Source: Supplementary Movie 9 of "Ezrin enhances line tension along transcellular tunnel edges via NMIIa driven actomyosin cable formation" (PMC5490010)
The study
The authors treat human umbilical vein endothelial cells (HUVECs) with the RhoA-inhibiting bacterial toxin exoC3, which makes tunnels open right through single cells (transendothelial cell macroapertures, TEMs). They cut at these tunnels with a laser, film what follows, and test what selected cytoskeletal proteins do there, by knockdown and with a physical model.

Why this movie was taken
It is the ezrin-knockdown case of the laser experiments; ezrin is a protein that links actin filaments to the plasma membrane. The cell received ezrin siRNA for 24 h, then exoC3 (100 μg/ml) for 24 h. It expresses LifeAct-GFP, which labels F-actin (shown in grey/white). The TEM is the round dark hole near the middle of the cell. Single panel, confocal, one frame every 2 s; the printed clock runs from 2 to 180 s, and a label reads "Ablation after 4sec". The exact ablation site is not marked in the frames checked. Scale bar 10 μm.

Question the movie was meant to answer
In a cell depleted of ezrin, how do the size and shape of the TEM, and the F-actin around it, behave over time after laser ablation?

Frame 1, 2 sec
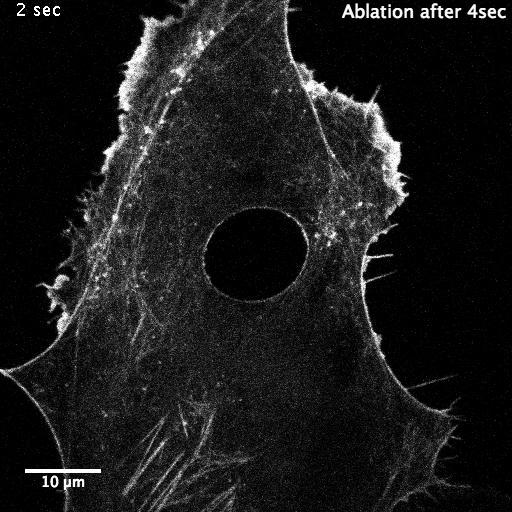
This is a single endothelial cell with a hole running right through it. ExoC3 ADP-ribosylates RhoA and so weakens the actomyosin contractility that normally keeps the cell thick. From other work, such cells spread thin until the upper and lower membranes meet and fuse. Membrane tension then pulls the tunnel open, much as a liquid film dewets, while line tension along the curved rim resists. F-actin assembling at the rim is thought to stiffen it and limit widening, and tunnels later close by membrane extension. Ezrin ties actin to the plasma membrane, so its depletion may weaken this restraint. The laser cut tests whether the rim holds the opening in check: if it does, the tunnel should widen or deform once the rim is severed.

Before the cut, the TEM is a smooth, slightly oval opening about 14 by 12 μm, as expected if forces around the rim are nearly balanced. LifeAct shows a thin, fairly continuous F-actin line around it, somewhat uneven in strength, so a rim still forms despite the ezrin siRNA; the remaining ezrin level cannot be judged here. The surrounding cytoplasm has little fibrous actin. Some bundles persist far from the TEM and along the cell's flank, and dense actin marks ruffled, probably lamellipodial edges, so the toxin has not abolished actin assembly.

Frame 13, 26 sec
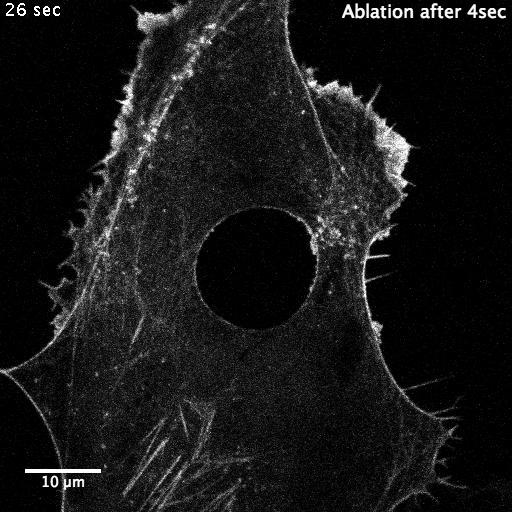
The cut releases the TEM, as expected if the rim had been holding back membrane tension. The marked cut at 4 s lies on the rim facing the actin-poor cytoplasm, and that rim gives way first: it retreats almost 2 μm within 4 s, while the tunnel gains about 14% in area in the first 2 s and about 23% by 8 s. Retreat then slows several-fold, apart from another small step at 18–20 s. This fits a brief elastic recoil followed by creep limited by drag or membrane supply. By 26 s the tunnel is about 16 by 15 μm, roughly 60% larger in area.

The expansion stays lopsided: the cut side has moved about 4 μm, while the opposite rim hardly moves. The opening nonetheless becomes nearly circular, with no lasting notch or tear, so line tension still smooths its edge.

LifeAct fades along the cut side toward the level of the cytoplasm, so the cell has not rebuilt a strong actin rim there. From about 18–22 s, F-actin thickens on the flank beside the punctate cluster. This could be local assembly reinforcing the rim, or existing actin swept up as the edge advances. One cell cannot show whether ezrin loss matters here.

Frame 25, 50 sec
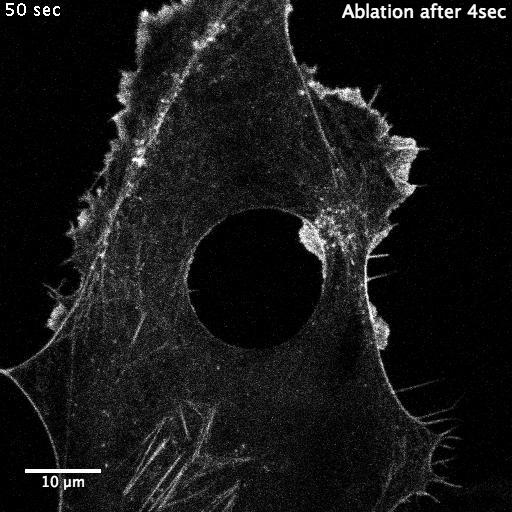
The cell now does two opposing things at the TEM: most of its rim keeps yielding to membrane tension while one flank starts to push membrane back into the opening. The tunnel widens from about 16 to 18–19 μm across, roughly 30% more area, and growth slows toward the end, as if tension is relaxing or resistance rising. The rim facing the actin-poor cytoplasm still retreats most, about 2.5 μm, under a very thin F-actin line.

Beside the punctate cluster, the thickened actin swells from about 30–34 s into a dense sheet that reaches roughly 2 μm into the tunnel. Because it advances against the widening, local actin assembly now explains it better than actin swept up by the edge. It resembles the lamellipodial ruffles on the outer margin, so Arp2/3-branched actin, probably Rac-driven, is a reasonable guess. In other work such extensions close TEMs. Here the ezrin siRNA did not prevent one from starting, but it has not yet stopped the tunnel widening.

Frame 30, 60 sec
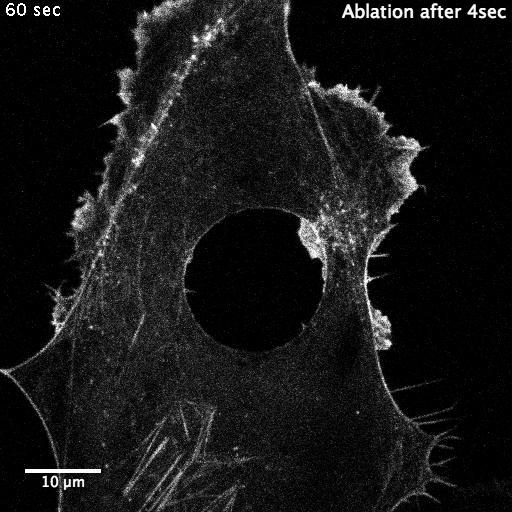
The tunnel is approaching a new balance: it still yields to membrane tension, but slowly. It gains only about half a micrometre, reaching about 19 μm in its longest direction and remaining nearly round. That is roughly 4% more area in 10 s, less than half the earlier pace. Tension has probably relaxed as the opening grew, though rising rim resistance would look similar. The remaining retreat is spread along the rim facing the actin-poor cytoplasm and the side across from the actin sheet.

The actin sheet stays dense, but its front barely advances, so polymerization there may be only matching the opposing tension or retrograde flow. LifeAct on the rim just beyond it becomes somewhat thicker and more beaded, suggesting that actin assembly is spreading along that flank. From about 54 s a tiny actin-rich nub also appears on the retreating rim. Its tip stays in place while the rim behind it withdraws, so it may be a point still attached to the substrate rather than a new assembly site. Without a control cell, neither the slowing nor the stalled sheet can be tied to ezrin loss.

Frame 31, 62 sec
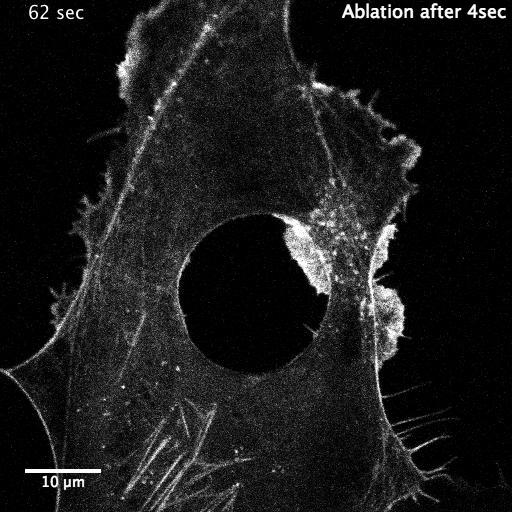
The cell is now extending membrane into the TEM along a much longer stretch of rim, yet tension is still winning overall. The actin sheet roughly doubles in length along the punctate flank, to about 10 μm, and reaches about 3 μm into the opening. Even so, the tunnel widens to about 19 by 21 μm, some 10% more open area, mainly because the rim facing the actin-poor cytoplasm gives way by almost 3 μm.

The clock advances only 2 s, but ruffles and filopodia are rearranged around the whole cell margin and LifeAct brightens abruptly everywhere. Recording almost certainly stopped and restarted here, so no rates can be drawn from this step. No new cut is marked. The further widening also weakens my earlier view that the tunnel was nearing balance.

The nub has become a short spike, but its tip has not moved: the rim has withdrawn behind it. It is best read as a retraction fibre, a thin tether left attached to the substrate, rather than a growing filopodium. Lamellipodial sheets also grow on the outer edge across the narrow bridge, suggesting regional Rac/Arp2/3 activity rather than a purely rim-specific response. Sheet growth despite ezrin siRNA argues against a strict requirement, if depletion is effective.

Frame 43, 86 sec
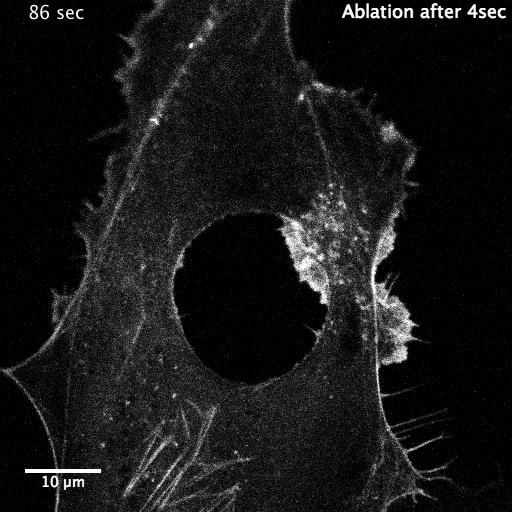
The cell keeps losing rim to membrane tension and regains little by protrusion, but the loss is slower than just after the cut. Retreat opens about 36 μm² in 24 s while the actin sheet covers only about 5 μm², so the TEM grows by about 11% in area. It lengthens gradually from about 21 to 22.5 μm, while its width rises only from about 19 to 19.5 μm. The rims away from the actin sheet yield, most clearly toward the stress fibre-like bundles. The tunnel becomes oval and flattened on the sheet's side, so line tension no longer rounds it fully.

The sheet makes little net advance apart from about 1 μm at its lower end, where it creeps along the rim. Its front turns ragged with small spikes, its LifeAct signal becomes patchier, and the line of the former rim behind it dissolves into the punctate cortex. This suggests actin turnover, with retrograde flow or tension probably offsetting polymerization. The outer lamellipodium across the bridge gains about 1–2 μm, so stalling may reflect local resistance at the tunnel. An ezrin effect remains untested here.

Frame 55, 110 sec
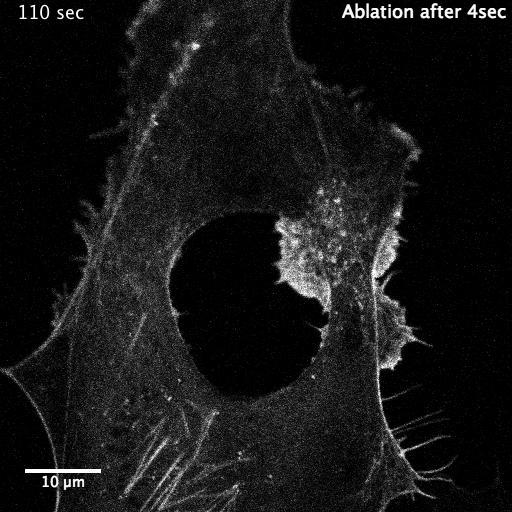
The actin sheet breaks out of its stall and pushes into the TEM again, so protrusion now recovers nearly half the area that tension takes. Its middle advances about 3 μm in 24 s, mostly from about 94 s, covering roughly 20 μm², with small spikes at a ragged front. LifeAct spreads into a broader, more even meshwork, consistent with renewed branched assembly, though adhesion or membrane supply could also have released the stall.

Meanwhile, the rim facing the stress fibre-like bundles retreats about 2 μm under very faint F-actin, lengthening the tunnel to roughly 24.5 μm; its width stays near 20 μm. The open area holds nearly steady until about 98 s, then grows as that rim gives way, for a net gain of about 8%. The shape departs further from a circle. The rim opposite the sheet keeps a clear LifeAct line and yields only about 0.5 μm over most of its length, so it may be resisting better.

The outer lamellipodium across the bridge loses about 30% of its LifeAct signal without shrinking, while the sheet advances. The two actin zones therefore do not simply rise and fall together. Sustained protrusion despite ezrin siRNA does not itself reveal ezrin's contribution.

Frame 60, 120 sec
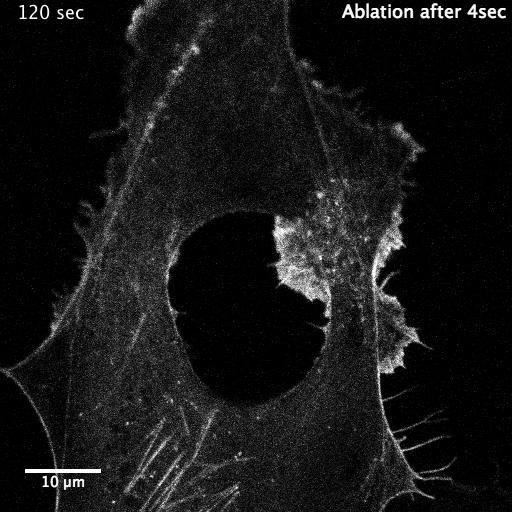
Membrane tension pulls clearly ahead again as protrusion falls away. The actin sheet's renewed advance has largely run out: its front gains at most about 0.5–0.7 μm in 10 s, compared with about 3 μm over the previous 24 s. The end facing the stress fibre-like bundles meanwhile yields by roughly 1 μm, so about four times as much area opens as the sheet covers. The TEM gains about 5% in area, lengthens from about 24.5 to 25.5 μm, and remains notched by the sheet.

LifeAct becomes more concentrated along the sheet's front and lower lobe, while the region behind thins into the punctate cortex. That fits assembly at the edge with disassembly behind it, probably balanced by retrograde flow. This second slowdown suggests that protrusion comes in bursts, as lamellipodia often do elsewhere, rather than closing the tunnel steadily. F-actin also persists between the sheet and the spike, but no second sheet forms there. Whether ezrin loss limits this closure remains unresolved.

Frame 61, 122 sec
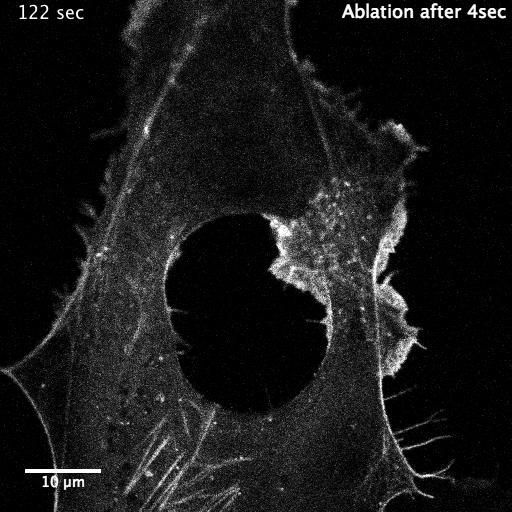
The cell is remodelling its protrusion into the TEM rather than enlarging it, while tension again gains at the far end. The clock advances only 2 s, but ruffles, puncta and bundles have rearranged throughout the cell and LifeAct brightens abruptly, as at 60–62 s. Recording almost certainly stopped again, so I draw no rates.

The actin sheet spreads 1–2 μm along the rim facing the actin-poor cytoplasm and its central tip pushes out slightly, but the front between them sinks back by just under 1 μm. LifeAct narrows from a broad meshwork to a dense band at the front, with a thin actin line behind the lower lobe. This fits edge assembly with disassembly or retrograde flow behind.

The end facing the stress fibre-like bundles yields a little over 1 μm, so the TEM reaches roughly 26.5 by 21 μm, about 8% more open area. F-actin thickens around the spike's base, so some assembly or accumulation extends beyond the sheet. The spike's own tip is still where it stood before the gap, as a retraction fibre's would be. Fine spikes now also trail from the opposite rim and could have the same origin. Ezrin's contribution remains unresolved.

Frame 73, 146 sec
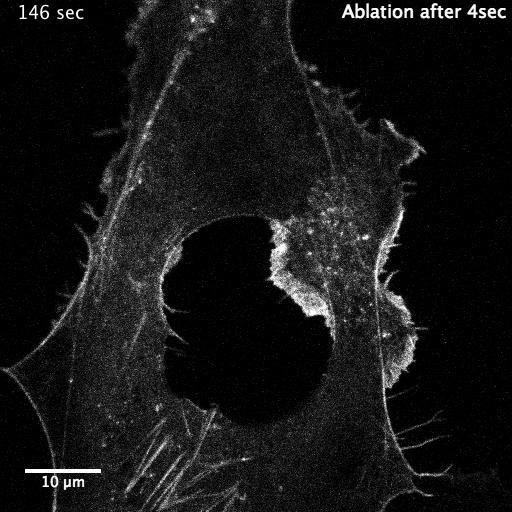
The cell restarts protrusion into the TEM along a different stretch of rim, while membrane tension keeps stretching the weakly reinforced far end. From about 134 s, LifeAct thickens in the sheet's lower lobe, which fills out into a dense band whose front advances roughly 2–3 μm; the central tip barely moves. The front straightens as this lobe grows, and the neighbouring spike is no longer distinct by 146 s, either overrun or retracted. This shift supports bursts of branched assembly that move along the rim, rather than a uniform closing front.

The end facing the stress fibre-like bundles gives way by another 1.5 μm or so, largely in a step at 138–140 s, making the TEM about 27.5 by 22 μm. In that step the rim slips back on both sides of one bundle's tip and settles against a thin actin strand joined to it, leaving a corner there. That bundle, probably adhesion-anchored, appears to pin the rim. On the rim opposite the sheet, a small actin-rich sheet develops. The spikes beside it keep their tips nearly in place as their bases withdraw, so they are probably retraction fibres rather than growing protrusions. Net closure has not begun, but ezrin siRNA evidently leaves sheet-like protrusion possible.

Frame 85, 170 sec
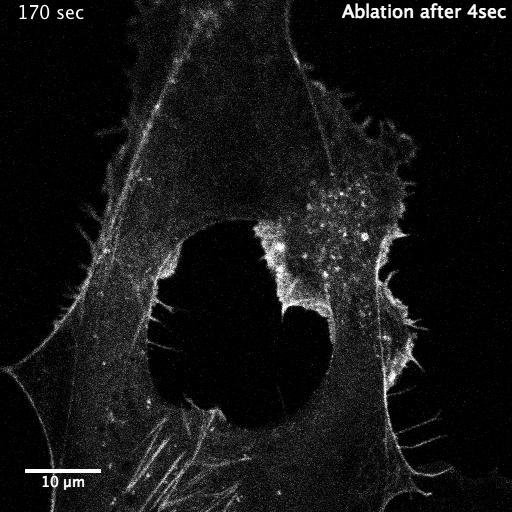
The cell now extends protrusion into the TEM at both ends of the actin sheet, but tension takes back about twice as much area, chiefly on the opposite side. The upper lobe pushes about 2 μm inward along the rim facing the actin-poor cytoplasm, while the lower lobe advances by a similar amount and draws out into a pointed tip. The middle front sinks back slightly, and LifeAct thins behind the lower lobe, again suggesting local bursts of assembly with turnover behind.

The rim opposite the sheet, steadier until now, yields about 2 μm, mostly from 158 s, while the bundle-pinned end barely moves. The TEM thus widens from about 22 to 24 μm at nearly unchanged length, with about 5% more open area. The small sheet there largely holds its place. The upper and lowest spikes lengthen as their bases retreat from nearly fixed tips, as retraction fibres do, whereas the middle one shortens from about 154 s, as if its attachment had let go. Closure has not clearly begun, and ezrin's role remains unresolved.

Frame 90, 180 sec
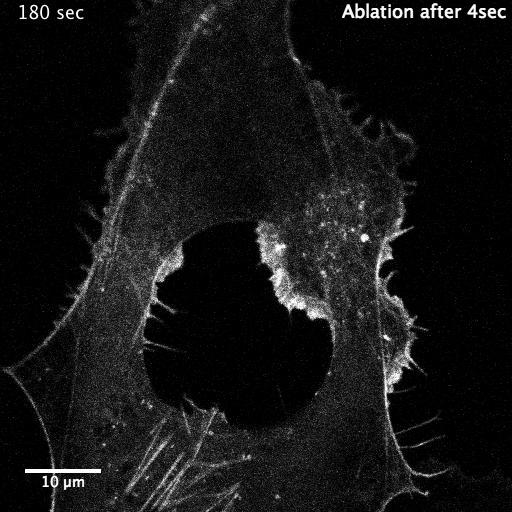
The cell keeps filling its tunnel from the actin-rich flank while the rim across from it still gives, so the movie ends with the two nearly matched. Growth now concentrates beside the bridge, where the sheet's lower lobe advances about 1.5–2 μm. This fills the recess behind its pointed tip, leaving only a fine spike, and LifeAct brightens into a dense front as the meshwork behind thins. The upper lobe slips back slightly, again fitting assembly that shifts along the rim.

The opposite rim retreats about 0.5 μm, though its small sheet thickens and extends by nearly 1 μm. The lowest long spike keeps its tip in place as its base withdraws, supporting a retraction fibre. The TEM reaches about 25 μm across with its length unchanged near 27.5 μm. Allowing for the sheet, its open area is roughly three and a half times the starting value. Closure has started locally but not overall; whether ezrin depletion permitted this widening needs control cells.

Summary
ExoC3 inhibits RhoA and so lowers contractility. From other work, membrane tension then widens tunnels in the thinned cell, while line tension from an actomyosin rim resists (PMC10959525). At 2 s the cell holds a smooth TEM, about 13–14 by 12 μm, inside a thin LifeAct-labelled rim. At 4 s the laser cuts the rim facing the actin-poor cytoplasm. That side recoils almost 2 μm in 4 s, then creeps back, and the tunnel reaches about 19 μm, nearly circular, at 60 s.

From about 30 s the cell also pushes a dense actin sheet into the opening beside the punctate cluster. The sheet advances in bursts, notably at 94–110 s and 134–180 s, and its active zone shifts along the rim, probably through Arp2/3-branched assembly. It regains at most about half of what tension takes until the last 10 s, when the two match. The weakly reinforced rim toward the stress fibre-like bundles keeps yielding until about 146 s, and later the rim opposite the sheet does so. Recording almost certainly stopped at 60–62 s and 120–122 s, so real time is longer than the clock.

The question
The movie partly answers it. After ablation, the TEM in this ezrin siRNA-treated cell enlarges until about 170 s: about 13–14 by 12 μm (2 s), 19 μm (60 s), 20 by 24.5 μm (110 s) and 24.5 by 27.5 μm (180 s), with open area about 3.6 times the starting value. It rounds up first (2–60 s), then becomes elongated and notched (from 86 s). F-actin fades on the cut side, remains a thin line along other stretches and builds into protrusive sheets locally; no uniform thick cable forms and the tunnel does not close. By comparison, an exoC3-only tunnel in the same study jumps about 1.6-fold in area within 2 s of a cut and then nearly stops within about 20 s; another jumps more than threefold and then creeps. The prolonged widening here fits a rim that is slow to regain line tension. These are single cells with different starting sizes, and ezrin level is not measured, so ezrin's role is suggested, not established.

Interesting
First, the actin sheet grows beside the punctate cluster, while lamellipodia grow on the outer margin across the narrow bridge (60–180 s). The cell may have a regional Rac/Arp2/3 activity zone there, although outer LifeAct fell about 30% while the sheet advanced (86–110 s). I am confident of the pattern, less so of the cause; a Rac biosensor and the Arp2/3 inhibitor CK-666 would test it.

Second, the rim slips back abruptly at 138–140 s and then forms a corner at the tip of a stress fibre-like bundle, which hardly moves afterwards. Adhesion-anchored bundles may pin a widening tunnel. I am moderately sure; paxillin imaging and cutting that bundle would show whether the rim gives way again.

Third, the spikes on the retreating rims keep their tips nearly fixed as the rim withdraws; one tip stays within about 0.5 μm from 54 to 120 s. They are probably retraction fibres, so the rim may have to peel off the substrate as it widens. I am fairly sure; a membrane marker with integrin imaging would test it. The tunnel end away from the bundles also drifts inward by about 1 μm after 128 s, possibly dragged by the neighbouring sheet.

